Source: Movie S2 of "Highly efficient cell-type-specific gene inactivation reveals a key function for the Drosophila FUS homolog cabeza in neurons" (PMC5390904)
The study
The authors make mutant and conditional alleles of cabeza (caz), the Drosophila homolog of human FUS, a gene implicated in ALS and frontotemporal dementia, and test what loss of caz does in the whole animal and in chosen cell types.

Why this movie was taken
It is part of the basic description of the caz2 mutant at eclosion, the step when the adult fly leaves the pupal case. The caz2 allele was made by imprecise excision of a P-element and lacks exons 1 through 3. caz is on the X chromosome, and the paper uses hemizygous males to study such alleles; the sex of these animals is not stated for the movie. Several animals are filmed side by side in a single view on a dark background, in plain colour with no fluorescent marker. A printed label reads "caz2 10x speed": playback is 10 times faster than real time. There is no clock or scale bar. A companion movie (S1) shows wild type controls at the same speed.

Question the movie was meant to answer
How do caz2 animals behave at eclosion, and how far does each one get over the course of the film?

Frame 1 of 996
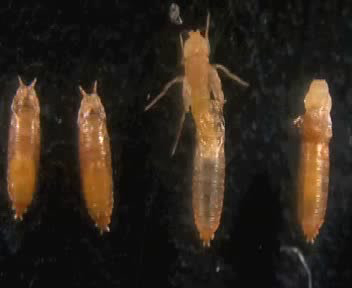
Four caz2 animals lie at different points of eclosion, when the pharate adult must force itself out of the puparium, the hardened larval cuticle that encased metamorphosis. In normal flies, ecdysis hormones (ETH and eclosion hormone) and CCAP neurons drive a motor programme. Rhythmic contraction of thoracic muscles expands the ptilinum, a sac on the head that pops the operculum, and coordinated abdominal peristalses then carry the body out (PMC7225733). Success therefore depends on central circuits, motor neurons, muscle and body pressure. Caz is an RNA-binding protein, the fly FUS homolog, so the film asks whether animals lacking it can start and complete this sequence.

The two animals in closed cases, with anterior spiracles still projecting from the front, have not begun to emerge. The animal at the far end has opened its case: its pale front end protrudes past what is probably the displaced operculum, while its abdomen still fills the puparium. Its neighbour is furthest along, with head, thorax and several legs free, wings still folded, and the rear of the case empty and translucent; only the hind part of the abdomen seems to remain inside. Its pale, unexpanded state fits recent emergence, though tanning normally takes hours. A single frame cannot show whether either is advancing or stuck.

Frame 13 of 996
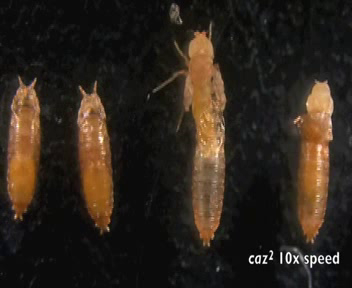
The animal furthest along is driving its legs and swinging its front end, so the thoracic motor circuits, motor neurons and leg muscles work at least well enough for active movement without normal caz. One outstretched leg is held out and then quickly drawn in against the body, the legs on the other side change angle, and the head and thorax lean over. None of this translates into exit: the abdomen stays in the front part of the case. The legs appear to push against little, and in normal eclosion the final escape depends mainly on abdominal waves, which I cannot make out here.

The far-end animal makes two quick outward thrusts, each followed by a slip back to where it began. Its head is narrow, with two projections, when pushed out and becomes blunter while withdrawn. This probably reflects pressure pulses filling and emptying the ptilinum, although head tilting could add to the shape change. It gains no clear ground. The two closed animals do not visibly change. The interval is probably only seconds of real time, too short to call any animal stuck.

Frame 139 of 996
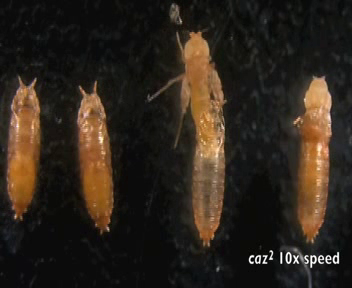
The far-end animal runs a regular pumping motor programme, but its thrusts do not hold. It pushes out and slips back about sixteen times, once every eight film frames or so, roughly three seconds of real time if playback is 25 frames a second. The head is broadest just before each push and narrowest at and just after it, and the hind abdomen shifts back and forth inside the translucent case in the same rhythm. Head tilting alone therefore cannot explain the cycle; a coordinated body contraction driving pressure forward is the likely cause. A steady rhythm implies that its central pattern generator is firing. The current frame catches an outward phase, so its apparent gain is not progress.

The furthest animal repeatedly extends and folds a leg on one side while the opposite legs sweep and the thorax sways. Its leg circuits and muscles stay active, yet its abdomen keeps the same position in the case and shows no comparable rhythmic shift. Either abdominal propulsion is too weak or absent, or the abdomen is held by the case; these views cannot separate these. The two closed animals remain unchanged, which could mean they are not yet ready or cannot start.

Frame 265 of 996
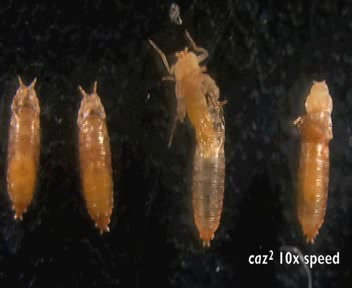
The furthest animal now recruits whole-body lunges as well as legs, but the hind abdomen still anchors it. Three times, near the start, the middle and the end of the interval, the thorax swings sharply to the same side while the forelegs are thrown out ahead of or beside the head, and each of the first two is undone within about a second or two. Between them the trunk makes smaller sways, and it settles into a growing lean before the last and deepest lunge, in which the exposed abdomen curves at the mouth of the case. The head ends lower because the body has bent, not because it slid back: the boundary between the filled and empty parts of the case has not moved. One-sided contraction of abdominal muscles could produce the bends, as could legs pushing on the substrate. Either way, paralysis of the exposed body is not what holds it; weak or poorly coordinated propulsion, or a trapped abdomen, remain possible.

The far-end animal makes about sixteen more thrusts at an unchanged rhythm and is now in a withdrawn phase, so none has brought lasting gain. The two closed animals show no visible change.

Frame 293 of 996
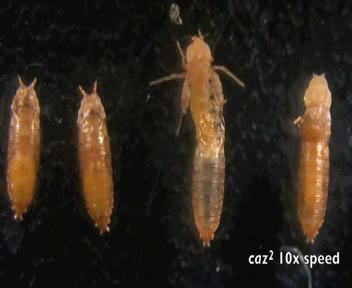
The furthest animal undoes its lunge, so that bend was a reversible posture rather than a step out of the case. The sharp bend is gone almost at once, within a second or so, but a milder lean lasts through most of the interval before the trunk straightens. The quick return could come from muscles on the opposite side, or from a bent abdomen springing back under body pressure. A leg on the other side then unfolds, and the animal holds a leg out on each side in a splayed, bracing-like stance, with small adjustments until one lifts slightly at the end. Sustained extension on both sides suggests that leg motor output is not limited to one side. The legs still gain no useful purchase: the hind abdomen fills the same part of the case, so straightening accounts for the head's forward shift.

The far-end animal pushes out and slips back repeatedly, ending in another outward phase with the pale zone exposed behind its head. Its pumping drive persists without a clear lasting gain. The two closed animals remain unchanged.

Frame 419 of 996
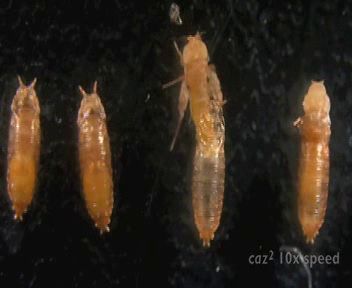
The furthest animal keeps its leg motor circuits cycling without turning that effort into exit. The braced stance breaks up early, and one leg then folds against the wing and swings out again about six times before it ends tucked in with a milder lean. Midway the trunk makes another brief lunge, and later both forelegs are thrown outward for a moment. This repeated extension and flexion means motor neurons can still recruit opposing leg muscles, so gross leg paralysis is unlikely, though force and coordination remain untested. The hind abdomen stays lodged at the same level, so the missing step is still its release or propulsion. The wings remain folded, which need not be a separate defect: in normal flies, expansion follows escape and is delayed by confinement.

The far-end animal makes about fifteen more thrusts with the same rhythm and slips back after each, so its pumping drive still gives no lasting gain. Both closed animals remain unchanged, with no sign of an opening attempt.

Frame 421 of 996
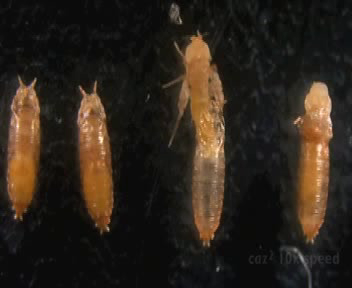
The far-end animal reshapes its head without getting any further out. The front of its head changes almost at once from a flat edge with two small projections, probably antennae or bristles, to a smooth, pale, rounded lobe, while the exposed body shifts slightly to one side. The change comes in the withdrawn part of its cycle, when its head is usually broadest before the next push. It fits a pressure pulse swelling the ptilinum and hiding the projections. A small roll or tilt of the head could hide them too, and the tip does not advance, so this is at most one part of the pumping already described.

The furthest animal's front end eases slightly back toward the midline and its trailing leg shifts a little, continuing the partial undoing of its lean, while its hind abdomen stays lodged at the same level. The closed animals do not change. This interval is too brief to judge progress for any of them.

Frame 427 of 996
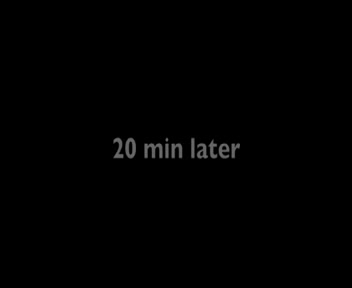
The animals are out of view here: a title card says the film jumps 20 minutes, so nothing they do in that gap is recorded. The last visible state is the baseline. The furthest animal was moving its legs with its hind abdomen lodged in the case, the far-end animal was pumping with only its front end exposed, and two cases were closed.

The gap is a useful test. In the companion wild-type film, two flies go from first pushing at the case to leaving it in roughly one and a half to two minutes, assuming 25 frames a second. Both caz2 animals that have started have already been shown for longer than that, about two and three-quarter minutes, without progress. Twenty more minutes should separate slow emergence from failure. If they are at the same level afterward, delay alone becomes a poor explanation, and weak propulsion or a trapped abdomen more likely. Fatigue, or drying that sticks cuticle to case, could then add to the original problem. The closed animals are harder to judge, since their readiness to eclose is unknown.

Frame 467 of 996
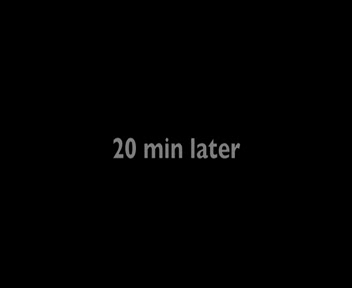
The four animals stay out of view behind the 20-minute title card, so this interval gives no new evidence about their motor activity or progress, and their state is unknown until they reappear.

When they return, position and movement should be read separately. An animal still moving but held at the same level would show that its motor drive has outlasted the normal time for escape without enough effective propulsion, or against a case that grips it. An animal that has gone still at that level would be harder to interpret, because exhaustion, drying, death or simply a pause between bouts could each silence it, and none of these would reveal the original defect. A freed animal would instead point to slow eclosion rather than a complete block.

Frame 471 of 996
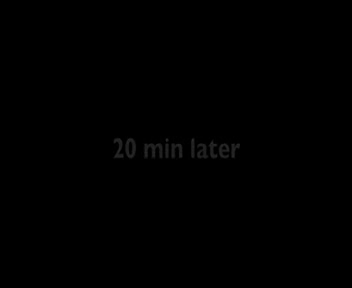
The four animals remain unseen while the 20-minute title card fades, so this interval adds nothing about their movement, progress or survival. The last visible state still stands as the baseline: one animal with its hind abdomen lodged in the case, one pumping with only its front end exposed, and two closed cases.

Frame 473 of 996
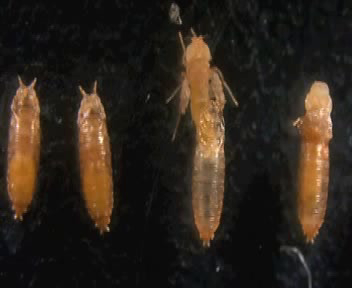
The two caz2 animals that had begun to emerge are still in their cases after the 20-minute gap, about ten times longer than the one and a half to two minutes the wild-type flies in the companion film need. In the furthest animal the hind abdomen still fills the front of the puparium, with the empty, translucent rear behind it. The far-end animal exposes only its pale front end, and its abdomen still occupies the case. Merely slow emergence is now a poor explanation; ineffective propulsion, a gripping case, or both fit better.

The furthest animal also keeps its wings folded and its body pale. In normal flies, bursicon promotes wing expansion and cuticle tanning after escape; expansion comes within about 30 minutes of leaving the case and darkening over about three hours (PMC6936260). Folded wings therefore fit a fly still entrapped, and pallor this early says little. Its splayed legs cannot show by themselves whether it is still trying.

The two other cases remain closed, so those animals may be blocked earlier or simply not ready.

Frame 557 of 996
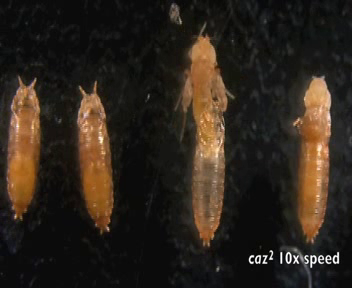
The furthest animal is alive and still driving its legs more than 20 minutes after it was already partly out, but with clearly less vigour than before the gap. Movement of its trunk, and of the legs on one side, has fallen to less than half; the deep lunges and wide foreleg throws have stopped, and one middle or hind leg does most of the visible work. That leg folds against the wing, swings out again, stays extended through much of the interval, then tucks in as the foreleg beside the head is drawn in and the trunk leans slightly. Fatigue, drying or an adopted resting posture could explain the decline. Failure to emerge is still not simply a complete loss of motor activity. Its hind abdomen stays lodged at the same level, so leg movement still does not supply the missing propulsion or release.

The far-end animal shows no such decline: it thrusts about ten times at the same rhythm and with a similar stroke, each time slipping back. Its generator and the muscles of the stroke therefore remain active, probably weak or working against a tight case; the present outward position lies within that cycle. The closed animals show no opening attempt, so their readiness and viability remain unknown.

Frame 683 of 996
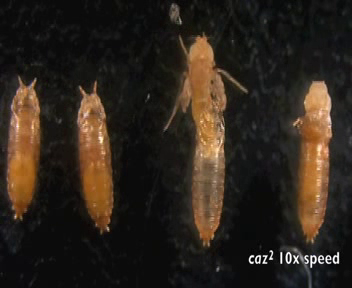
The furthest animal continues at the reduced level of activity it returned with, holding a splayed stance and making no exit. The leg lying along one wing first tucks in a little further, then swings out and stays at nearly the same angle for the rest of the interval. The foreleg beside the head and the legs on the other side make only small shifts, ending with one trailing leg held further out. The held leg could reflect sustained motor drive, or simply a limb resting between bouts, so this posture alone is not evidence of fatigue. The hind abdomen remains lodged at the same level, and no clear abdominal wave is visible.

The far-end animal thrusts about sixteen times at its usual rhythm, once also twisting its head and drawing it in further than usual, and ends blunt and slightly withdrawn. Its pumping drive therefore persists, and none of its outward positions was lasting progress. The closed animals do not visibly change.

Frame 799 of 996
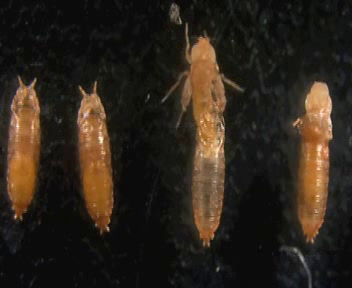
The furthest animal moves its legs slightly more than in the previous interval, but it does not regain its early vigour: trunk and one-sided leg movement stay near half of what they were at the start. On one side, the middle leg unfolds away from the hind leg lying along the wing, folds back, then swings out again and stays extended. The foreleg then straightens as the trunk leans briefly, and ends reaching well past the head, while the opposite leg bends and re-extends. Fore and middle legs change posture on their own schedules, so separate leg motor pools can probably still be recruited late in the attempt. Lasting fatigue or drying thus remains possible alongside the original block. The hind abdomen remains lodged at the same level, leaving the stall at abdominal propulsion or release from the case.

The far-end animal thrusts about sixteen times, narrowing with its two projections showing as it moves out and blunting as it slips back, and ends withdrawn as an uneven rounded lobe. Pressure pumping continues at the same pace, still with no lasting gain. The closed animals show no opening attempt.

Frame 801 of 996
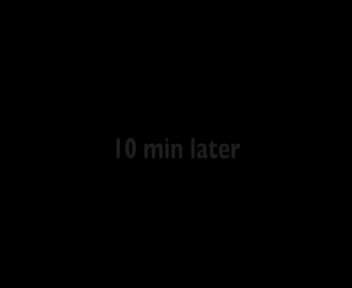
The four caz2 animals go out of view behind a second title card, this time for a 10-minute jump, so nothing they do in that gap is recorded. The last visible state becomes the new baseline: the furthest animal still moving its legs with its hind abdomen lodged in the case, the far-end animal probably still pumping with only its front end exposed, and two closed cases.

With the earlier 20 minutes, this takes the two started animals past half an hour of attempted emergence. Failure to leave is already well supported for them, so the new gap mainly tests endurance: whether motor drive persists, or fades through exhaustion, drying or death. It also gives the closed animals more time to open, although if they stay shut, that still would not separate a block before opening from simple unreadiness.

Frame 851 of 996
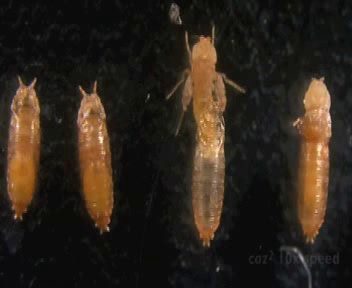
Both caz2 animals that had started are still in their cases more than 30 minutes into the film, so the extra time has not rescued emergence. The furthest animal's hind abdomen remains lodged at the front of the puparium ahead of the empty, translucent rear, with its wings folded and body pale. Normal flies expand their wings within about half an hour of leaving the case and darken over some three hours (PMC6936260), so folded wings fit continued confinement, while pallor at this stage says nothing about the hormonal state.

Its forelegs now reach past the head on both sides, with other legs splayed. This fits a held reach or brace, but limp legs could look similar, so motor drive after the gap still has to be shown by movement. The far-end animal's head has gone from an uneven lobe to a narrower, pale front with two projections, so it probably moved at some point during the gap. This shape falls within its earlier pumping cycle, and its abdomen still fills the case.

The other two cases remain closed, leaving an early block, unreadiness or death unresolved.

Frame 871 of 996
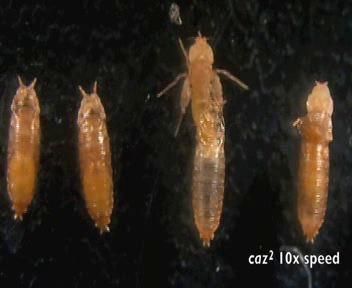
The furthest animal still has working leg motor control after more than half an hour, so its splayed pose after the gap was not limpness. Both forelegs first stay stretched past the head. One then swings inward until its tip shows just in front of the head, while the middle leg on that side extends, sweeps backward and partly recovers. The trunk leans slightly the other way, so motor neurons are still driving these legs on separate schedules. The hind abdomen remains lodged at the same level, so persistent leg drive still brings no release.

The far-end animal's head goes from narrow with two projections to a blunt, slightly withdrawn lobe, then narrows again with the projections showing as the body leans sideways. This probably continues the pressure pumping, which has also outlasted the gap, but its tip ends no further out. Weak abdominal propulsion and a gripping case remain possible for both animals. The closed animals show no opening attempt.

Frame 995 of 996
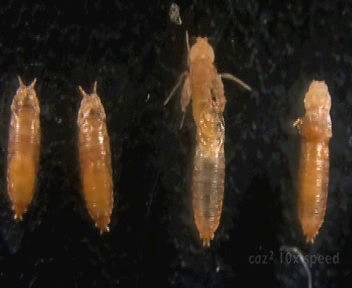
None of the four caz2 animals has left its case when the film ends, after more than half an hour. The furthest animal gives one more burst of leg activity: early on, one foreleg reaches past the head and withdraws while the middle leg on that side sweeps back against the wing, then swings out again. The legs then mostly hold a splayed posture with smaller adjustments. Motor neurons and muscles thus still move the legs, but the hind abdomen remains lodged at the same level.

The far-end animal is still thrusting, about sixteen times here, at the rhythm and stroke it had at the start. Both ends of the stroke now lie about a fifth of a stroke deeper in the case, so it has slipped back slightly rather than advanced.

These two animals start eclosion but cannot finish it. A preserved rhythm with no forward ratcheting suggests weak force or grip in each stroke more than a missing motor programme, though a gripping case remains possible. The film cannot say whether neurons or muscles are at fault; in other work caz2 animals have fewer, misoriented dorsal abdominal muscles, and restoring Caz in neurons alone rescues eclosion (PMC7190187). The closed animals never visibly attempt to open, leaving their readiness and viability unknown.

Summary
Eclosion is a hormone-triggered motor programme. In normal flies, rhythmic thoracic contractions expand the ptilinum and open the operculum, and coordinated abdominal peristalses then carry the adult out (PMC7225733). In the companion wild-type film this takes two flies roughly one and a half to two minutes, assuming 25 frames a second. Four animals carrying caz2 are filmed, and none completes the sequence.

At frame 1 the furthest animal already has its head, thorax and several legs free, the far-end animal exposes only its front end, and two cases are closed. Through frame 421 the furthest animal cycles its legs and lunges sideways several times (near frames 145, 217, 265 and 355), but its hind abdomen stays lodged. The far-end animal thrusts out and slips back about once every eight frames, roughly three seconds of real time, with its hind abdomen shifting in step.

After the 20-minute gap (cards at frames 427–471) the furthest animal still moves, but with less than half its earlier trunk movement and almost no lunging. The far-end animal keeps its rhythm and stroke. After the 10-minute gap (card at frame 801) both patterns continue to frame 995, more than 30 minutes after the start. The closed animals never visibly change.

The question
The movie answers this partly. It is clear for the two animals that had started: they stay alive and active but fail to leave. The furthest reaches a free thorax and front abdomen, with its hind abdomen held at the same level in frames 1, 293, 799 and 995. The far-end animal gets only its front end out; its thrusts recur throughout, and by the last segment they start and end about a fifth of a stroke deeper in the case than in the first. Frames 557 and 871 show movement persisting after each gap.

For the two closed animals, the film shows no opening but not why; two of the four wild-type animals in the companion film also stay closed throughout, so this is not evidence of a defect. Four animals cannot give a failure rate or prove that caz loss is the cause.

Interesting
1. The far-end animal keeps a regular rhythm but does not ratchet forward (frames 3, 11, 293, 995). Wild-type flies thrust at a broadly similar pace, yet their strokes add up to exit. The pattern generator therefore probably works, and force, grip or coordination within each stroke is lacking; a tight case could have the same effect. My confidence is moderate. In other work, caz2 animals have fewer dorsal abdominal muscles, occasionally misoriented, and neuronal Caz rescues eclosion (PMC7190187). Recording abdominal muscle activity and force, with caz restored in neurons or muscle precursors, would test which matters here.

2. Leg activity outlasts effective exit in the furthest animal, but declines across the first gap (frames 293, 557, 799), and no abdominal rhythm like its neighbour's is visible. Its propulsion may have stopped, or the case may grip the abdomen. I am confident of the mismatch, not of its cause. In a companion film, caz2 flies dissected from the case still show motor deficits, so grip alone is unlikely to explain the failure. Freeing animals at known times and scoring abdominal waves and leg strength would separate fatigue from the original defect.

3. The furthest animal keeps folded wings beyond 30 minutes (frames 1, 995). Confinement delaying bursicon release is likely, but a separate hormonal defect is possible; pallor adds little, since normal darkening takes about three hours (PMC6936260). My confidence is low to moderate. Wing expansion after manual release, with bursicon measured and compared with confined wild type, would distinguish them.

